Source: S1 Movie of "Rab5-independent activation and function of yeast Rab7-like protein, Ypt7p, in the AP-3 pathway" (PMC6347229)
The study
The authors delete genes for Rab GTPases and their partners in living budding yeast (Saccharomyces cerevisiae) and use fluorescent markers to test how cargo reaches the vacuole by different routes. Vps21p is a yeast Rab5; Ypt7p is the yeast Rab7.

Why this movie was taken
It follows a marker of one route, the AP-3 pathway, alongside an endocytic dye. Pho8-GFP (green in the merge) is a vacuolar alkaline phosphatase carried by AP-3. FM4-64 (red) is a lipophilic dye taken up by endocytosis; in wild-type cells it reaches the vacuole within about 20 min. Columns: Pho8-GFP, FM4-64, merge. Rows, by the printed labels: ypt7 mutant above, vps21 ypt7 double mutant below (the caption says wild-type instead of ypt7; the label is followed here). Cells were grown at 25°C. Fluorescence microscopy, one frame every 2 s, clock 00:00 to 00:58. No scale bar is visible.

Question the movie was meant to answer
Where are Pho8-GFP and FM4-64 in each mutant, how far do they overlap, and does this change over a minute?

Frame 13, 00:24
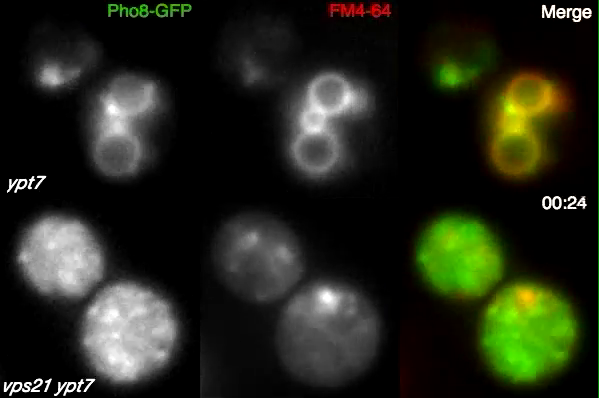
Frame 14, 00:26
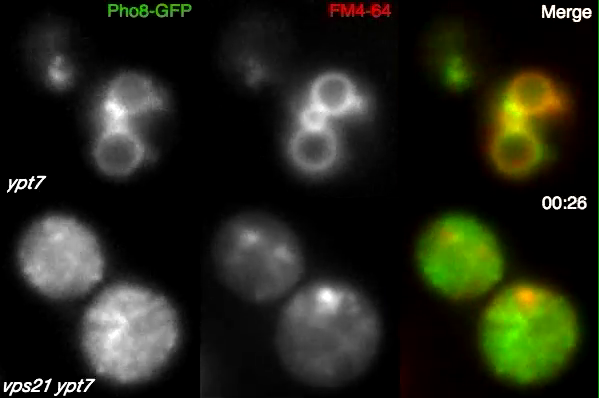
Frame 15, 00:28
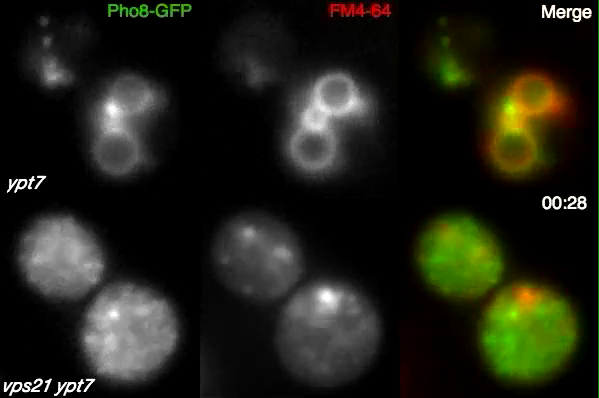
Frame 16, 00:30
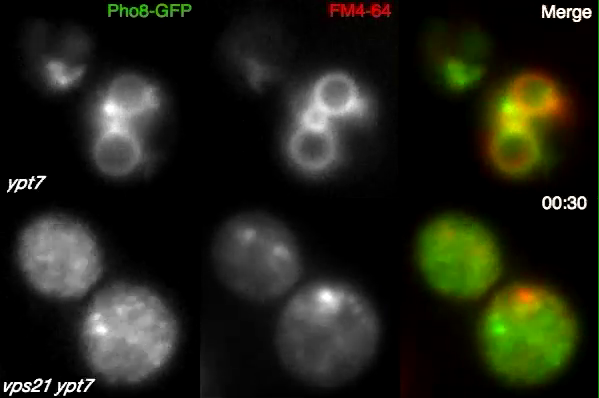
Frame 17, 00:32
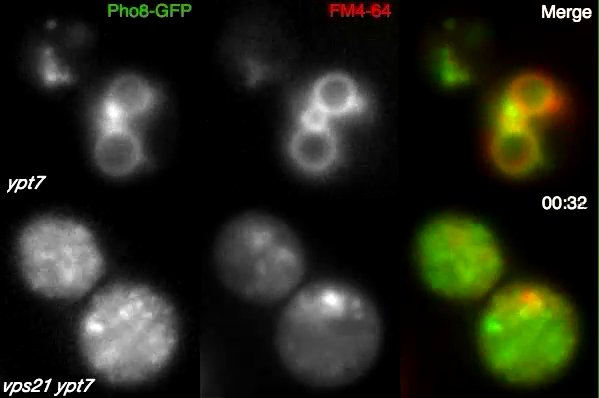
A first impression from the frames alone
The vacuole group swings and holds a tilted position for several frames in the dye only, so the two channels may be separate time series. Seen: from about 00:26 the FM4-64 rims tilt. They stay tilted through roughly 00:28 to 00:36 and are back by about 00:44. The Pho8 rims keep their position throughout. The notes read this as the two channels missing the same instant within a sample. That does not fit a tilt held for several successive 2 s samples, because an interleaved Pho8 exposure should have caught it at least once. Inference: the Pho8 and dye series may have been recorded one after the other, or been misaligned in time when the movie was assembled. The less likely biological alternative is that the Pho8-bearing and dye-bearing rims are not the same membrane. If the series are separate, the near-zero fine Pho8/dye correlation in the double mutant is expected for mobile membranes and says little about separation. Overlap on stationary structures would still be informative.

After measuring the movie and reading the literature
Green frames probably out of order in one row
In one row of one yeast movie the dye-stained vacuoles seem to swing while the green vacuole protein stays put, but the green frames appear to be displayed out of order, and once sorted by an independent part of the image most of them match the dye in time.

No raw file or timestamp is available, so the direct test of frame order cannot be run. What follows rests on one row of one movie: two image regions, 30 frames, one swing.

In the ypt7 row the FM4-64-stained vacuoles swing at frames 14-20, the lower one by about 4-5 pixels. The first reader saw that correctly. Pho8-GFP does not swing at those frames, but it does show the swung pose, in scattered frames such as 3, 5 and 26.

As displayed, this Pho8 series has no detectable order in time: frames 2 s apart are no more alike than frames 40 s apart. That holds in both the vacuole group and a second cell body at top left, probably a neighbour or bud, while the dye in both is smooth. The two regions nevertheless share a hidden order: each picks the same closest frame in 19 of 30 cases, and an order computed from one makes the other smooth.

The order from the top-left body, computed without the vacuoles or the dye, puts the Pho8 swing in register with the dye swing. Three of four tracks match (r = 0.93, 0.81, 0.86); the vertical track of the upper vacuole does not (0.04). Frames whose best dye match lies within two frames rise from 5 to 24 of 30, and from 4 to 24 of 30 in the reverse test.

Several results count against a perfect account. Under that order vacuole frames 1-12 alone do not match the dye. The start of the order is unreliable. Vacuole GFP does not fade significantly. Sharpness changes together in both regions, so some focus or contrast variation is present, though the regions' overall changes are nearly uncorrelated (0.07), which one shared focus variable would not give. The data do not separate a lag of zero from one frame.

The best reading is that the Pho8 frames of this row are displayed out of order, and that both channels come from one recording. How this happened is untested. The merge uses the same misplaced frames (30 of 30), so its colour fringes should not be interpreted.

For the biology little changes. Sorting raises fine Pho8/FM4-64 correlation from 0.70 to 0.78, in 23 of 30 frames, in line with the paper's statement for ypt7. This does not extend to the double mutant: its Pho8 is largely in order, its dye series may be partly displaced, and synchrony there could not be shown. Low fine correlation in that row therefore remains weak evidence of separation.

All five figures and S1 Table were opened; neither they nor the passages read mention this. Verdict: most likely a presentation artefact.

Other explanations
1. Two series recorded one after the other. Needs a swing in Pho8 at another time or none. As shown, no circular lag fits (best r 0.22-0.39); sorted, zero lag is first of 60 in both regions. A separate series that was also scrambled would have to copy one irregular time course by chance. About 6%. Not excluded without metadata.

2. Focus, stage or contrast jitter in GFP only. For: sharpness co-varies between regions (rho 0.71). Against: distance matrices of the two regions barely correlate (0.07), sharpness itself becomes smoother in the other region's order (lag-1 0.17 to 0.58 and 0.07 to 0.50), and jitter would not follow the dye's time course. About 4% as the main cause; some jitter on top is likely.

3. Pho8 and dye on different membranes. Against: sorted lower-vacuole y follows the dye, r 0.93. About 1% for these vacuoles.

4. Decoder fault. Against, by reasoning only: clock and dye in the same video frames are in order. About 1%.

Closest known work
PMC6347229 (opened): same movie and the same colocalization statement; frame order and swing not mentioned.
PMC11355451 (opened at search terms): corrects x,y stage drift and jitter in time-lapse microscopy; same concern with faulty frame sequences, but position, not time order. 
PMC7046765 (not opened): recovers dynamics from snapshots by pseudotime; related idea, different data.
Left as new: only a quality note on one row of this movie. Four method or correction searches are too few to claim that such errors are undescribed.

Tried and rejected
- Circle fit failed on the upper vacuole; replaced by template tracking.
- Fixed lag between channels as shown: no fit.
- File-name sort rule: does not resemble the recovered order, by inspection only.
- Order from one vacuole: similar runs, wrong joins, no match with the dye (r -0.09 to 0.07).
- Control: method recovers the real FM4-64 order from the top-left body, rho 0.93.
- Exact duplicate Pho8 frames: none (closest pair 10 and 11, mean difference 2.4 grey levels).
- Double mutant Pho8: sorting gives no real gain between cells (z -6.7 against -6.1 and -6.4). FM4-64 gains (z -8.0, -8.5 against -4.6, -3.8) and its intensity then declines (rho -0.70, -0.77, against 0.21, 0.02), but no ordering gave a cross-channel match that held in both cells. Undetermined.

